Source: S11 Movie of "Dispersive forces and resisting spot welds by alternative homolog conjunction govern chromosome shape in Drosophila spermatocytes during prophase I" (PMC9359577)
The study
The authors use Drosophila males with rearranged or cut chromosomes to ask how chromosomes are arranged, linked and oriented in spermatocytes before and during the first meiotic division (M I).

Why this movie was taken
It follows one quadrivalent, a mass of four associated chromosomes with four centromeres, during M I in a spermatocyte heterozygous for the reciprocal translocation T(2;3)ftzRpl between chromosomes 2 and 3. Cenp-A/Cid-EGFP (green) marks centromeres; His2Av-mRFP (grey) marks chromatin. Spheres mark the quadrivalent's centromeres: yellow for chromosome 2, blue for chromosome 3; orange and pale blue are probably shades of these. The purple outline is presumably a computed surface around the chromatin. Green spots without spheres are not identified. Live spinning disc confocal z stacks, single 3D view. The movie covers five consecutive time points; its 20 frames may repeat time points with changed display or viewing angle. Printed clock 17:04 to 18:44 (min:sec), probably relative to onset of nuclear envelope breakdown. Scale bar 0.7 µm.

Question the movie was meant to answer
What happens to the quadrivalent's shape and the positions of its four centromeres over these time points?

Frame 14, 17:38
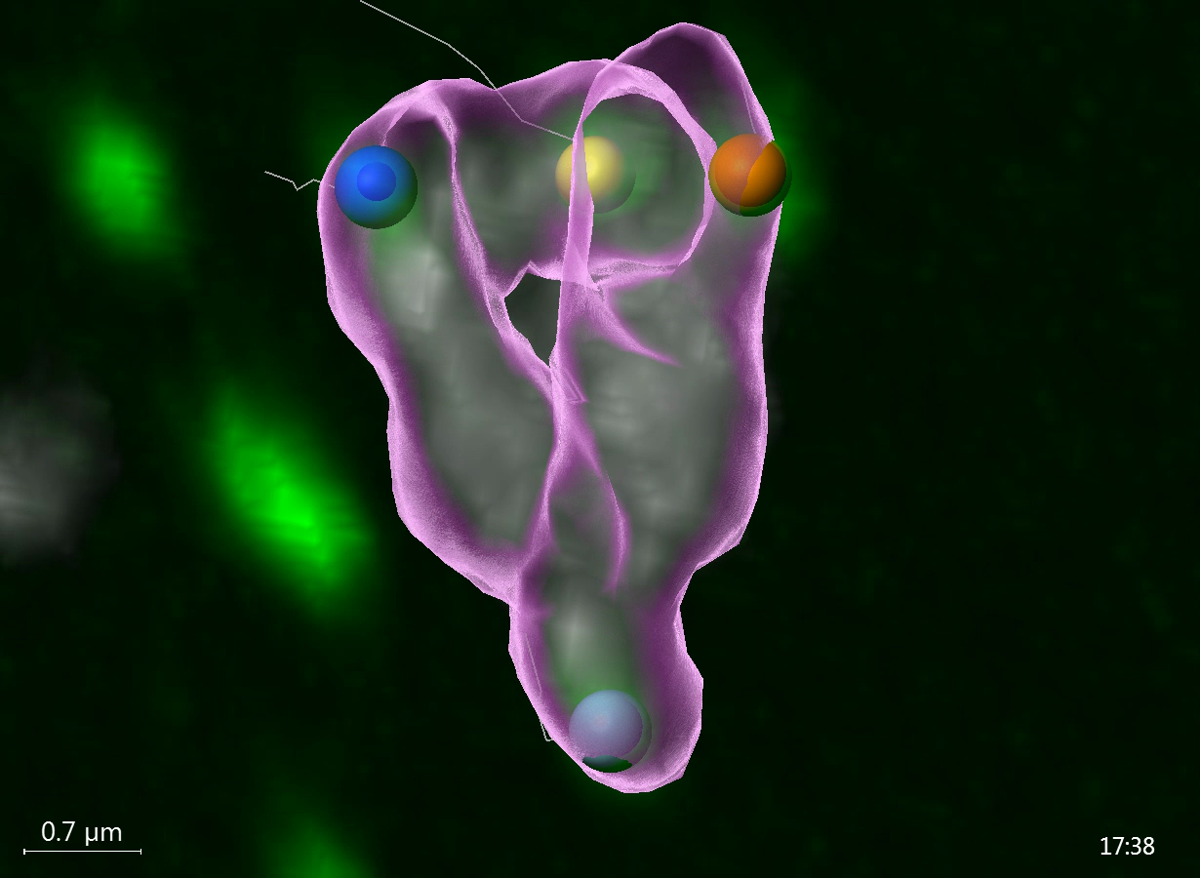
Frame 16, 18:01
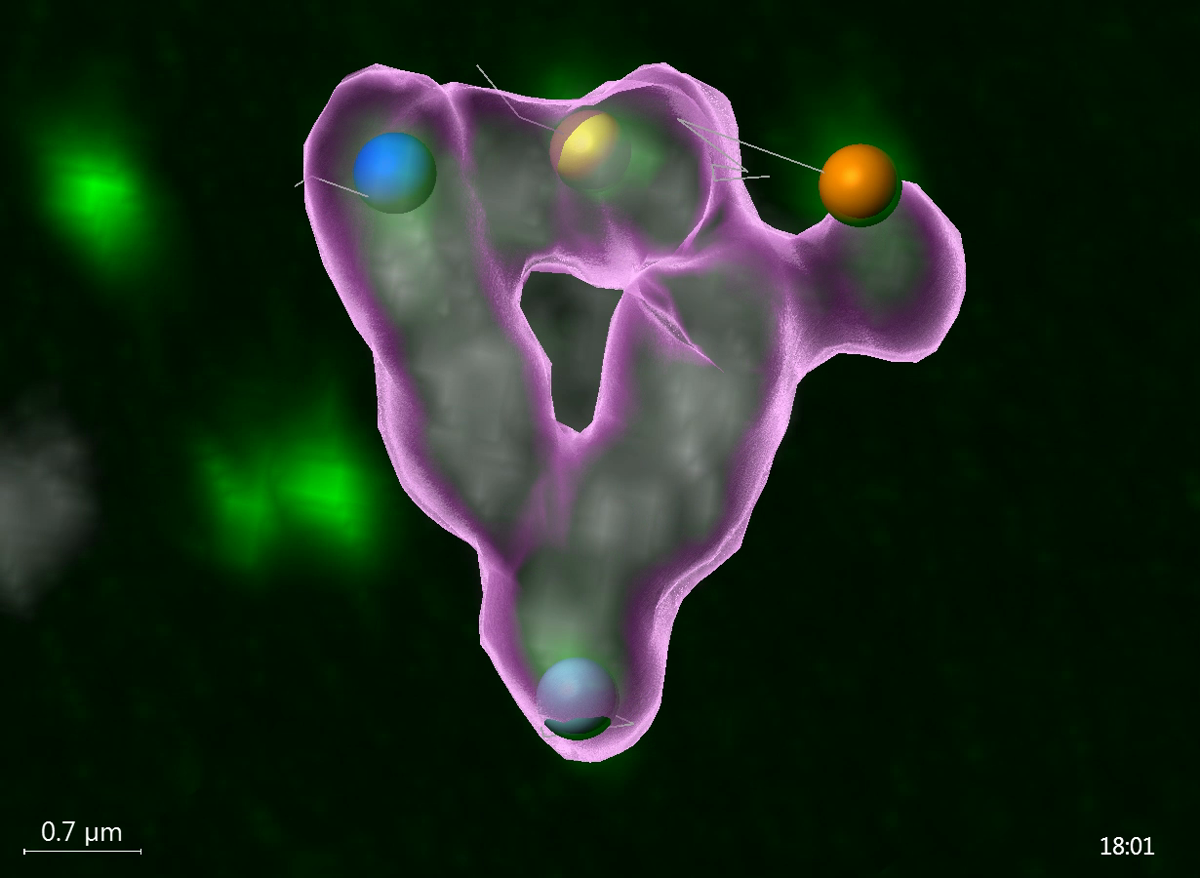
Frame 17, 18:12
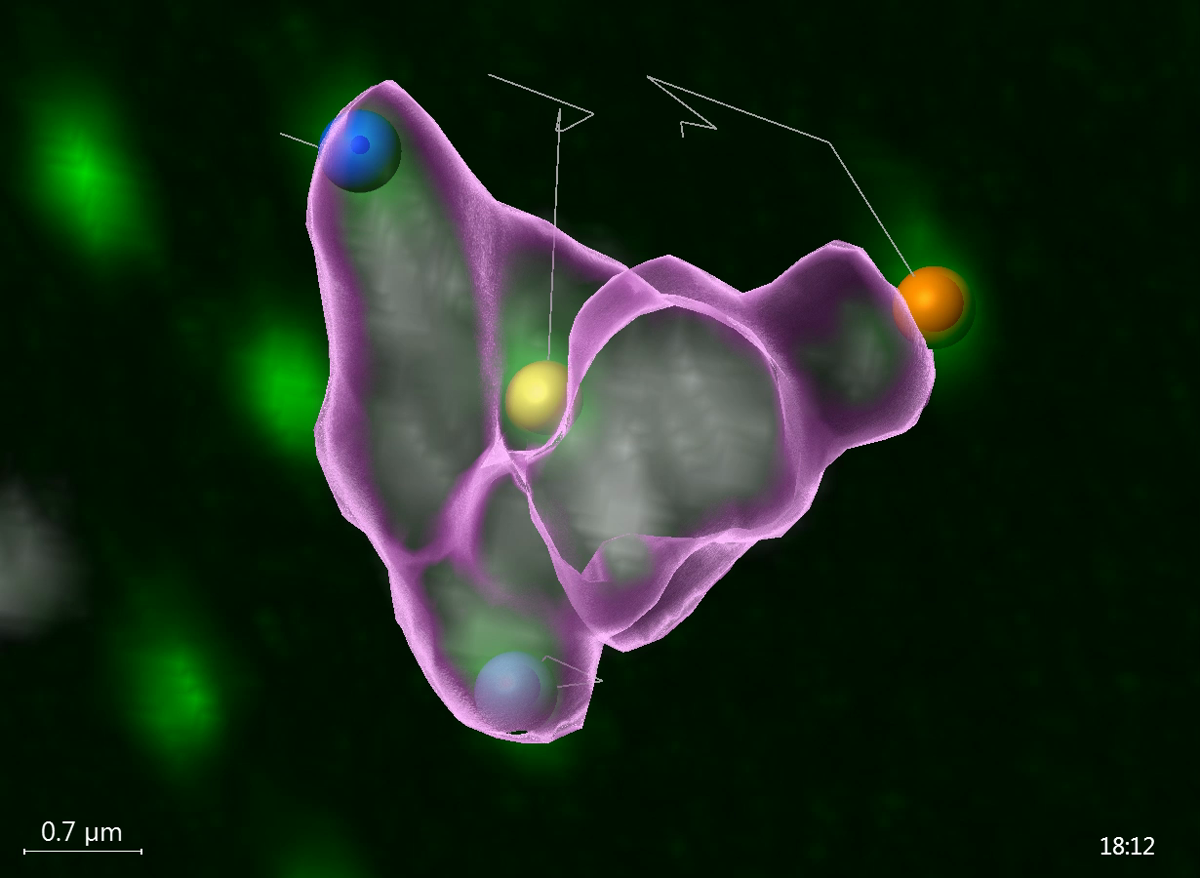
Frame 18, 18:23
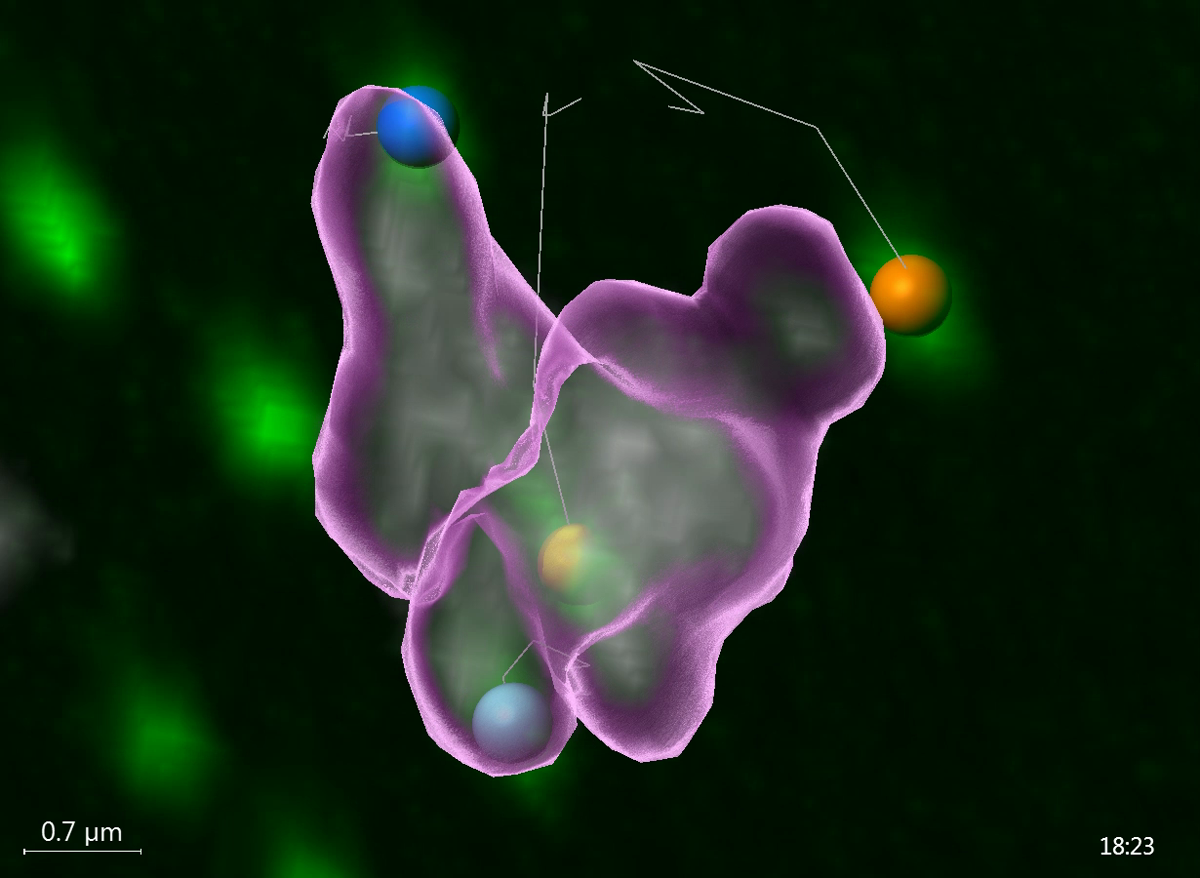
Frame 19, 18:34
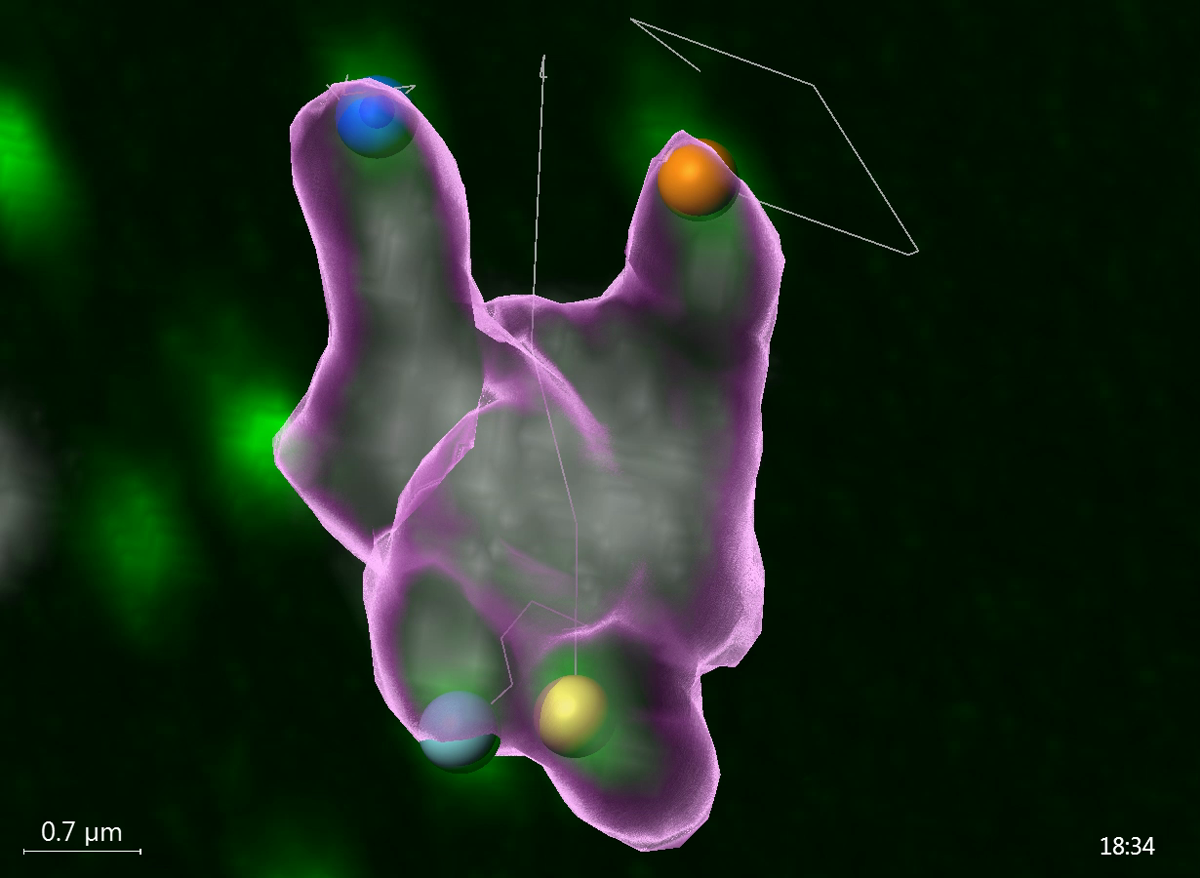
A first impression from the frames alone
The crossing centromere appears to pass through or over the hole in the ring. Seen: the gap between lobes is widest at 18:01. At 18:12 the crossing centromere lies close to where the gap had been, and the gap is gone. It then continues toward the tip, and its track is nearly straight from 18:01 onward. Inference: the hole may be a corridor holding a microtubule bundle, along which the kinetochore is drawn through the ring rather than around it. Passing through or across the ring would fold it into a twisted or figure-eight form, which would place formerly diagonal centromeres on the same side. The diagonal ridges on the later computed surface are compatible with crossed arms but do not prove them.

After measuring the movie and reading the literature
One centromere folds the chromosome ring shut
In one fly sperm-forming cell, a corner of a ring of four joined chromosomes moves quickly across the ring as its central hole disappears, an event the authors already describe as the ring changing into a crossed shape; whether microtubules pulled it through the hole was not tested and cannot be seen here.

First, what could not be tested: the movie has no z stack, side view, microtubule label or arm paint. So the route in depth, the pulling cause and the crossing of arms are untested, and everything below rests on one cell and one event.

The observation holds in that cell. The central hole is in the raw histone signal, not only in the computed surface. As an enclosed dark basin it is 24-44 grey levels deep in six of six frames to 18:01; by the next frame only fragments of 8 levels or less remain, and it does not return. Its raw area is largest at 18:01, but it is deepest at 17:16, and at lower thresholds the surface opening is larger at 17:27. In the interval of collapse one chromosome 2 centromere moves 1.5 micrometres in projection, after 0.15 in the previous interval, then continues nearly straight to the tip. The other chromosome 2 centromere also moves far, up to 1.36 micrometres in a step.

The route is barely constrained. After alignment, the centromere at 18:12 lies 0.3-0.4 micrometres from the former hole centre in the movie and in Fig 5E. Yet any straight path from top to tip would pass 0.11 micrometres from that centre. At 18:23 the sphere looks covered by surface, which speaks against the front face, but similar tint occurs at other times. The microtubule corridor is a guess.

Folding into a crossed form is the best reading of this cell and is already published. The authors state that alternate orientation turns the ring into an anti-parallelogram without a hole, and draw it above this very sequence. Comparisons are single cells and mixed. The one adjacent cell, S10, keeps a gap. The one alternate end state, S12, shows crossed surfaces but still small openings. In S8, a 3:1 case, the hole seems to fade before the centromere lies over the mass, so closure need not result from crossing. S9 and S13 are unresolved.

The nearest other paper opened describes rapid kinetochore-dependent jumps in these cells; that microtubules pull here is inference from it. Also inferred: because the centromere is a corner of the ring, passing the opposite arm in front or behind gives a crossed ring either way, so 'through' or 'across' is mainly handedness.

What remains new is small: frame-by-frame numbers for a reported event, and an untested route. Fig 5E times are also about 6:53 lower than the movie clock, so the clock probably does not start at envelope breakdown.

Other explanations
(1) Microtubule bundle through the hole as corridor: under 10%, untested. For: near-straight path; position 0.3-0.4 um from former hole centre in two drawn angles. Against: no microtubule label; chance projection overlap (0.11 um); hole collapses rather than staying open around the centromere. (2) Sliding over an outer face: front disfavoured at 18:23 by one depth cue, back not excluded; about 25% for the route, compatible with folding. (3) Hole loss only a surface-threshold effect: rejected, raw basin falls from 36 to <=8 levels. (4) Hole turned out of view by tilt: about 20% as a contribution. For: projected area falls 5.46 to 4.70 um2 at that step; the view is single. Against: hole does not return, and Fig 5E at 11:19 shows no clear through-hole, although its view there is close to the movie's, so it is a weak check. (5) Swap of track identity in the 11 s gap: under 5%; a green spot sits at each sphere. (6) General compaction closes the hole independently of the crossing: about 20%; S8 timing favours it, the same-interval collapse here speaks against it.

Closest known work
Nearest: PMC9359577 (source, opened): same cell, crossing, anti-parallelogram and hole loss. Left as new after it: only the frame-by-frame numbers for hole and steps, and an untested guess about the route. PMC5957430 (opened): rapid kinetochore jumps in Drosophila prometaphase I, lost on Spc105 depletion; ordinary bivalents, no ring. PMC13400751 (opened): alternate versus adjacent segregation in yeast, genetic, no ring imaging. PMC5832872 (opened): ring of separate chromosomes in human cells with lateral attachments, not a quadrivalent. PMC9408970 and PMC11477388 (abstracts only): scorpion quadrivalents; mantid trivalent. No paper retrieved showed a centromere passing through a ring multivalent.

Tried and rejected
Local-minimum score for the hole failed: ratios 0.50-0.65 in every frame, including those without a hole, from dim mask edges; replaced by enclosed-basin depth. Silhouette hole count contaminated by dark patches at spheres and dim lobes. Two-view depth from movie and Fig 5E failed: residuals to 0.18 um and camera not fixed across panels. Dark patch lower left of yellow at 18:12 as surviving half of a figure-eight: basins 5.7-7.3 levels, too near residual level. Hole depth against centromere position in S8 was not measured, only viewed.

